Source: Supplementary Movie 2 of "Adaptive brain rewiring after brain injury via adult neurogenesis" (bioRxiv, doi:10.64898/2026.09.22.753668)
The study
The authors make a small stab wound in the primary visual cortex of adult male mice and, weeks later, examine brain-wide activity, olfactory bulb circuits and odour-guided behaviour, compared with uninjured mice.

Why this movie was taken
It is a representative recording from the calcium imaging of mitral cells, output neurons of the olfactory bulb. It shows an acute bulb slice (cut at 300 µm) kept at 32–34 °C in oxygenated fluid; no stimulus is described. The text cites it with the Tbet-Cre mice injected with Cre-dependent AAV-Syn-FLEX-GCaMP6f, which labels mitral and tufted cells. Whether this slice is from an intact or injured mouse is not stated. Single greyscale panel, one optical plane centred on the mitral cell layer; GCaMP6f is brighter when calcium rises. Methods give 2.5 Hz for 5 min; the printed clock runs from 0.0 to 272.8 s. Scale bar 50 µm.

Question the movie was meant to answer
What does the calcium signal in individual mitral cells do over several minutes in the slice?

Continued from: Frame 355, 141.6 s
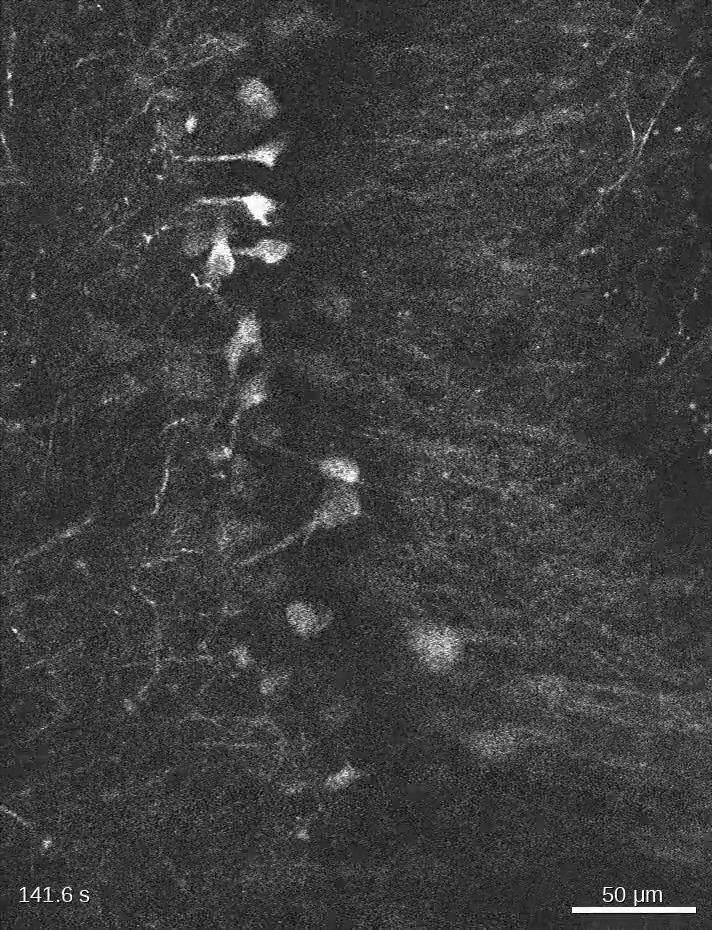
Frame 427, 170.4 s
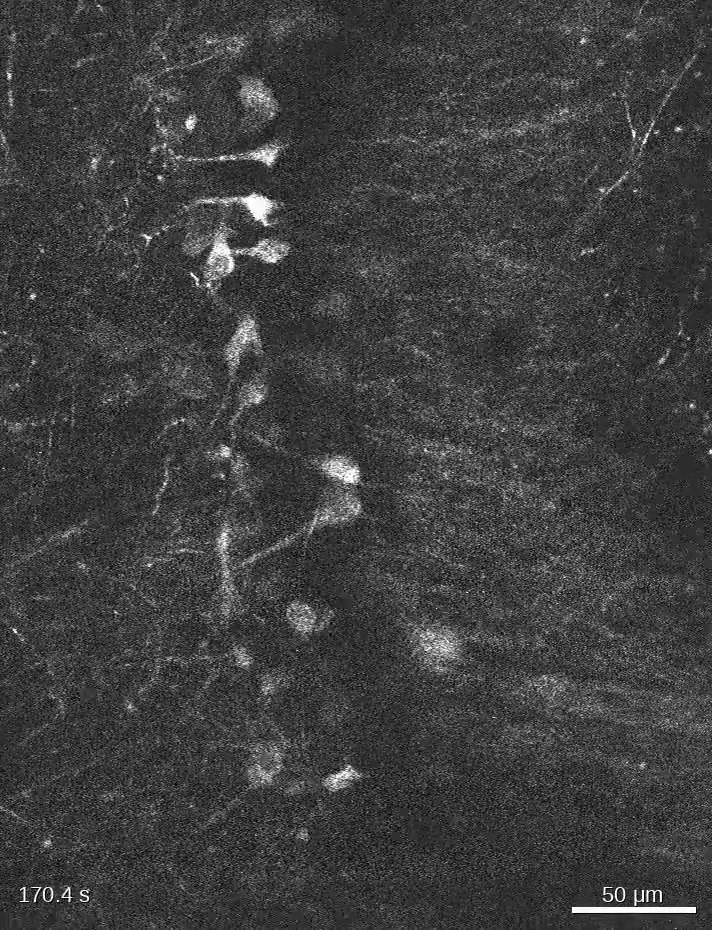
The upper cell of the touching pair fires in repeated bouts, and calcium again rises in its own dendrite as well as its soma. The bout seen at 141.6 s is over by about 145 s; a weak flicker follows near 148 s, and the cell is low at 151 to 154 s. It starts up at 155 to 156 s, falters, and peaks near 160.8 s, when its thin dendrite stands out, running away from the partner's. Soma and dendrite dim by 165.6 s and recover by 170.4 s, probably as back-propagating spikes open dendritic calcium channels. The quick falls suggest clearance remains effective. The partner's soma and dendrite show no matching swings.

Other cells change on slower clocks. The vertical process near the partner's dendrite tip emerges while the triangular cell it crosses stays dark, so it belongs to another neuron. The large soma with a dark nucleus near the far-end bright cell brightens between about 145 and 160 s, together with a dendrite, for a second time. The deep blurred soma that had come up by 124 s fades over the same seconds. Opposite changes against steady neighbouring fibres make calcium the likelier cause, although altered outlines in a few bright cells show that some focus drift is present.

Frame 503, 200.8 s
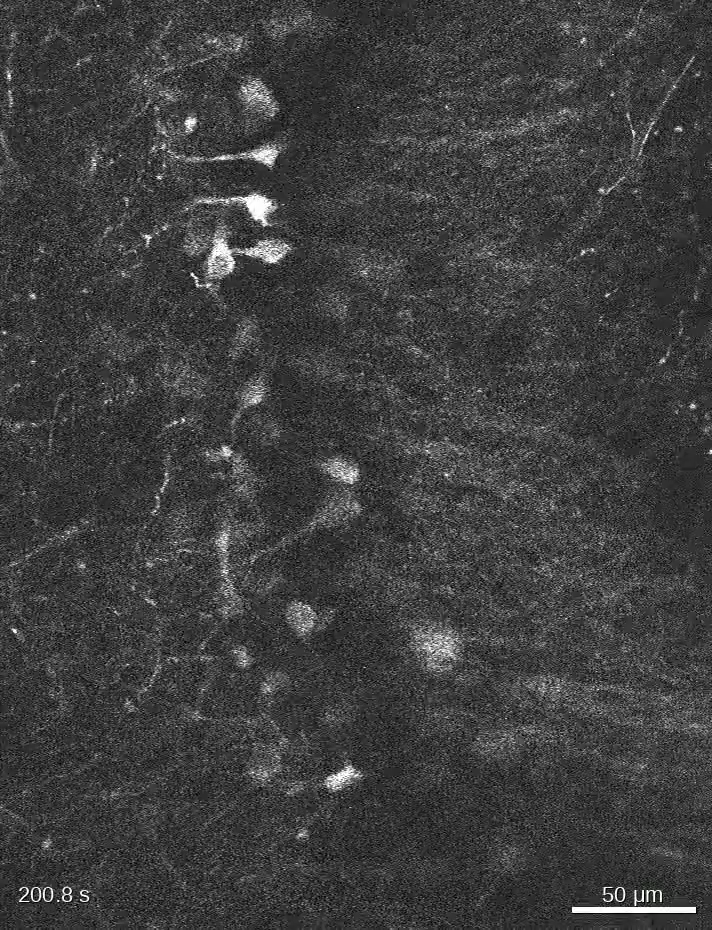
The upper cell of the touching pair goes through another full cycle of calcium entry and clearance, adding to the evidence for irregular, repeated bouts. Its soma stays high to about 176 s, ebbs to a low near 181 s, is bright again by 184 s and has two peaks, near 189 and 194 s, with its own dendrite clear at both. The dendrite has nearly faded by 195.2 s while the soma is still high, and the soma is down by about half at 200.8 s. Spikes probably invade the dendrite, whose thin volume then clears faster.

The elongated soma between the brightest cluster and a smaller neighbour ends its plateau. It holds its signal until about 190 s, falls to half by 192 s and is at its old resting level by about 197 s. Having come up within a few seconds near 42 s, it stayed high for about 150 s, so the cell behaves like a switch. The neighbour shows no such step, so a cell-specific end to sustained firing is likely, with inhibition possible.

The partner's soma and dendrite also weaken after 190 s, which could mean reduced calcium entry. However, a round soma looks altered and a fine neurite becomes clearer, so focus drift may contribute to the partner's loss.

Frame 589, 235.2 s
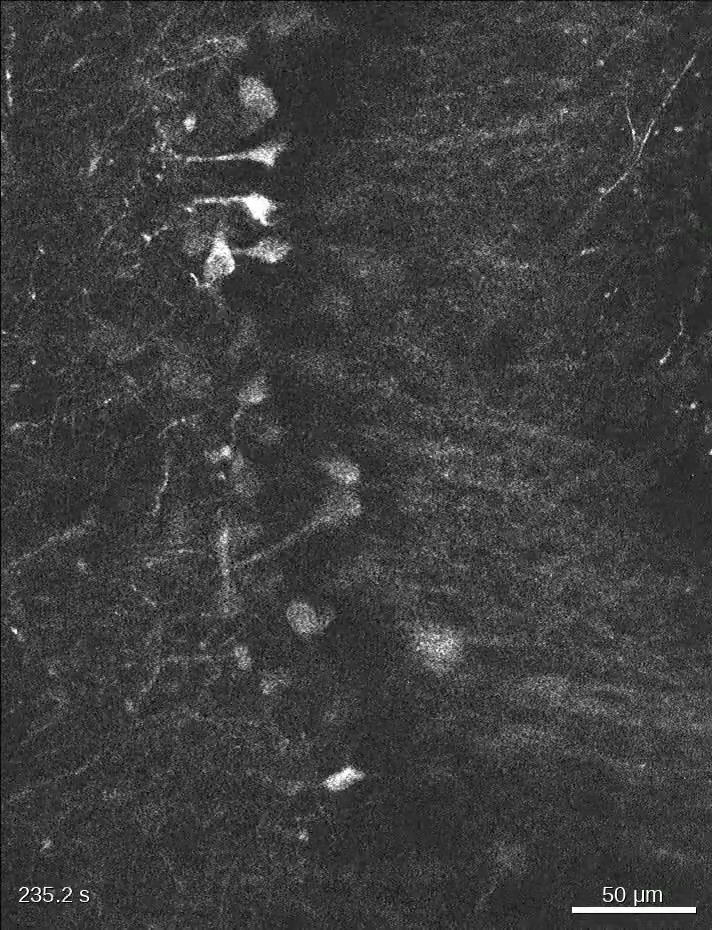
The upper cell of the touching pair continues in short, uneven bouts, so it is still switching between calcium entry and clearance after nearly four minutes. Its soma gives a brief flicker near 207 s, falls to a low by 212 s, is bright from about 214 to 217.6 s, has dropped by 221 s and is barely visible at 229.6 s, then partly recovers from 231 s. The dendrite rises only faintly in these bouts, fitting weaker spiking than before. Each bright phase probably reflects a spike burst, with clearance overtaking entry between them. The gaps remain uneven, and brief bursts could be missed.

The partner's soma stays at the lower level it reached after 190 s, with its long dendrite still visible, and ignores its neighbour's swings, so the two cells remain uncoupled in timing.

The elongated soma near the brightest cluster stays faint, consistent with prolonged silence. The large soma beside the bright cell at the band's far end completes a second plateau of about a minute, fading by about 217 s. The deep blurred soma farther along does the reverse, clear near 212 s and fading by about 230 s, its fourth appearance. The vertical process dims later. These cells probably alternate between high and low calcium over tens of seconds, each on its own schedule.

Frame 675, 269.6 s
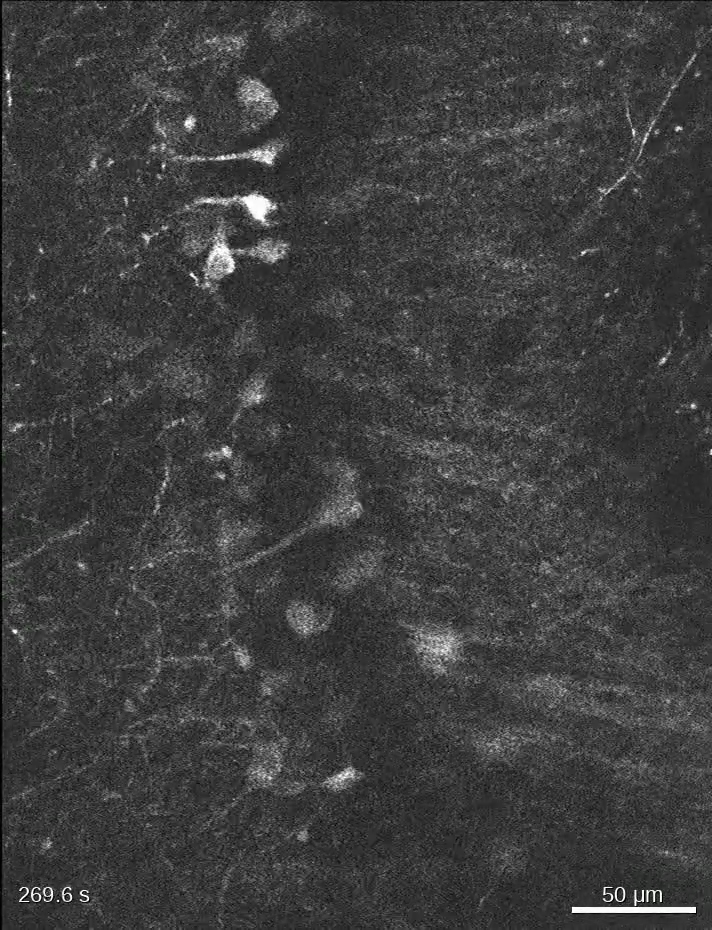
The upper cell of the touching pair is still firing in uneven bouts as the recording nears its end. Its calcium surges by 240 s with its dendrite, is still raised at 246.4 s, lingers at an intermediate level to about 254 s, reaches a low near 256 s, rebounds at 264.0 s and is nearly gone by 269.6 s. The thin process passing beneath the partner again appears at the high points and fades between them, supporting its assignment to the upper cell; it could be the axon or another dendrite. The partner's soma and dendrite show no matching swings.

Other cells follow their own timing. The vertical process fades gradually after 246.4 s. The blurred soma just deeper than the pair, lost since about 122 s, is back by 246.4 s and persists, while one beyond the brightest cluster fades. The large soma beside the bright far-end cell brightens for the third time, from about 260 s, and the deep blurred soma farther along returns at about the same time. Repeated returns to the same outlines suggest slow calcium cycles in these cells. The far-end bright cell dims and changes shape, so focus drift also contributes there. Irregular, cell-specific activity remains the best reading, without separating intrinsic bursting from synaptic drive.

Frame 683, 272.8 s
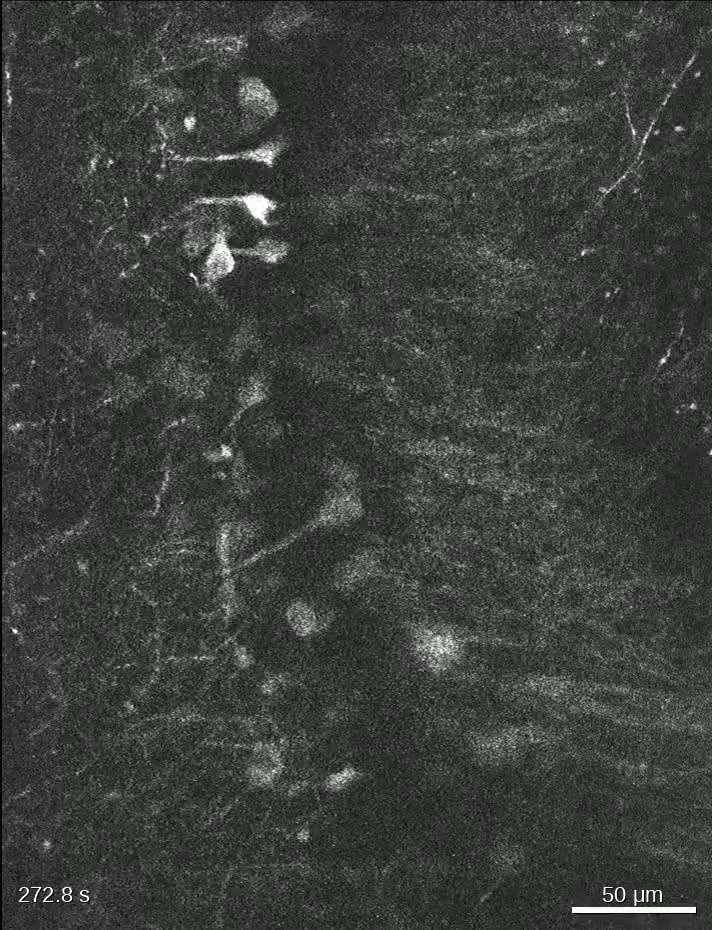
The upper cell of the touching pair stays quiet as the recording ends: its soma remains low from 269.6 to 272.8 s, so clearance has held and no new burst has begun. Its partner keeps a steady soma and long dendrite.

The large soma beside the far-end bright cell holds the high level it has just reached, with its nucleus dark and its outline sharp, so its third rise outlasts the brief changes in nearby fibres and is probably a real calcium plateau. The vertical process at the partner's dendrite tip brightens over these three seconds, possibly from calcium entry in its parent cell, but so short and late a change could partly be focus.

Over the whole recording, mitral cells use more than one temporal pattern: irregular bouts lasting seconds to tens of seconds, slow alternation over about a minute or more, and one switch-like plateau of about 150 s, largely out of step with their neighbours. The movie cannot tell whether intrinsic bursting or local synapses set these patterns, nor whether cortical injury alters them.

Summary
Mitral cells carry olfactory bulb output. When they fire, calcium enters through voltage-gated channels and pumps then clear it; GCaMP6f reports the balance. Without a described stimulus, several cells repeatedly loaded and cleared calcium on their own schedules. The upper cell of the touching pair was high at the start, low by 3.2 s, weakly active near 22 s, and in irregular bouts from 36 s until about 268 s, apart from a silence from about 110 to 138 s; its thin dendrite rose with the stronger bouts and cleared early. The triangular cell near the partner's dendrite was bright at 0.0 s, low by about 20 s, flickered near 54 to 60 s, and was high again from about 67 to 109 s. An elongated soma switched on near 42 s and off near 192 s. A deep soma cycled slowly, rising at about 45, 115, 198 and 261 s, and a large soma at the band's far end rose at about 58, 151 and 265 s. The brightest somata stayed high, some with slow changes. Intrinsic bursting, glomerular excitation and granule cell inhibition could all shape these patterns. Some changes in outline, especially late, are probably focus drift.

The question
In individual mitral cells, calcium fluctuates in irregular bouts, cycles slowly, switches into long plateaus, or hardly changes. The movie answers the question descriptively. The clearest evidence is the upper paired cell: bright at 0.0, 43.2 and 170.4 s, dim at 54.4 and 272.8 s. Timing mostly differs between cells: the touching pair's somatic signals were almost uncorrelated (about 0.14). Calcium does not give spike counts, brief events could be missed, the strongest plateaus reach the display ceiling, and some cells may be tufted. The movie cannot identify the drive or, with mouse group unstated, show an effect of injury.

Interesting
First, the elongated soma held a plateau of about 150 s, with an onset and an end of only a few seconds. Bursts of mouse mitral cells in slices averaged about 2 s (PMC11275187), whereas in anaesthetized rats mitral cells fire bursts often longer than 100 s that are asynchronous even between adjacent cells, and membrane bistability was suggested as the cause (PMC4254087). This plateau looks more like the second pattern. I am confident of its timing, not its cause. Patch recording during imaging, with synaptic blockers, would test it.

Second, the touching pair behaves separately, and each cell's dendrite follows its own soma as the two diverge. They may serve different glomeruli, since evoked synchrony between mitral cells is glomerulus-specific, with coupling through gap junctions or glutamate spillover proposed (PMC11275187). Confidence is high for separate timing and low for separate glomeruli. Dye fills and paired recordings would test this.

Third, the deep soma returned at intervals of roughly 60 to 85 s while fibres beside it hardly changed, so this is probably a slow calcium rhythm rather than focus. Only four rises were seen, too few to call it periodic. A longer recording with a calcium-insensitive reference fluorophore and tetrodotoxin would test it, and would also show whether the steadily bright somata fire tonically or are simply overloaded or highly expressing.

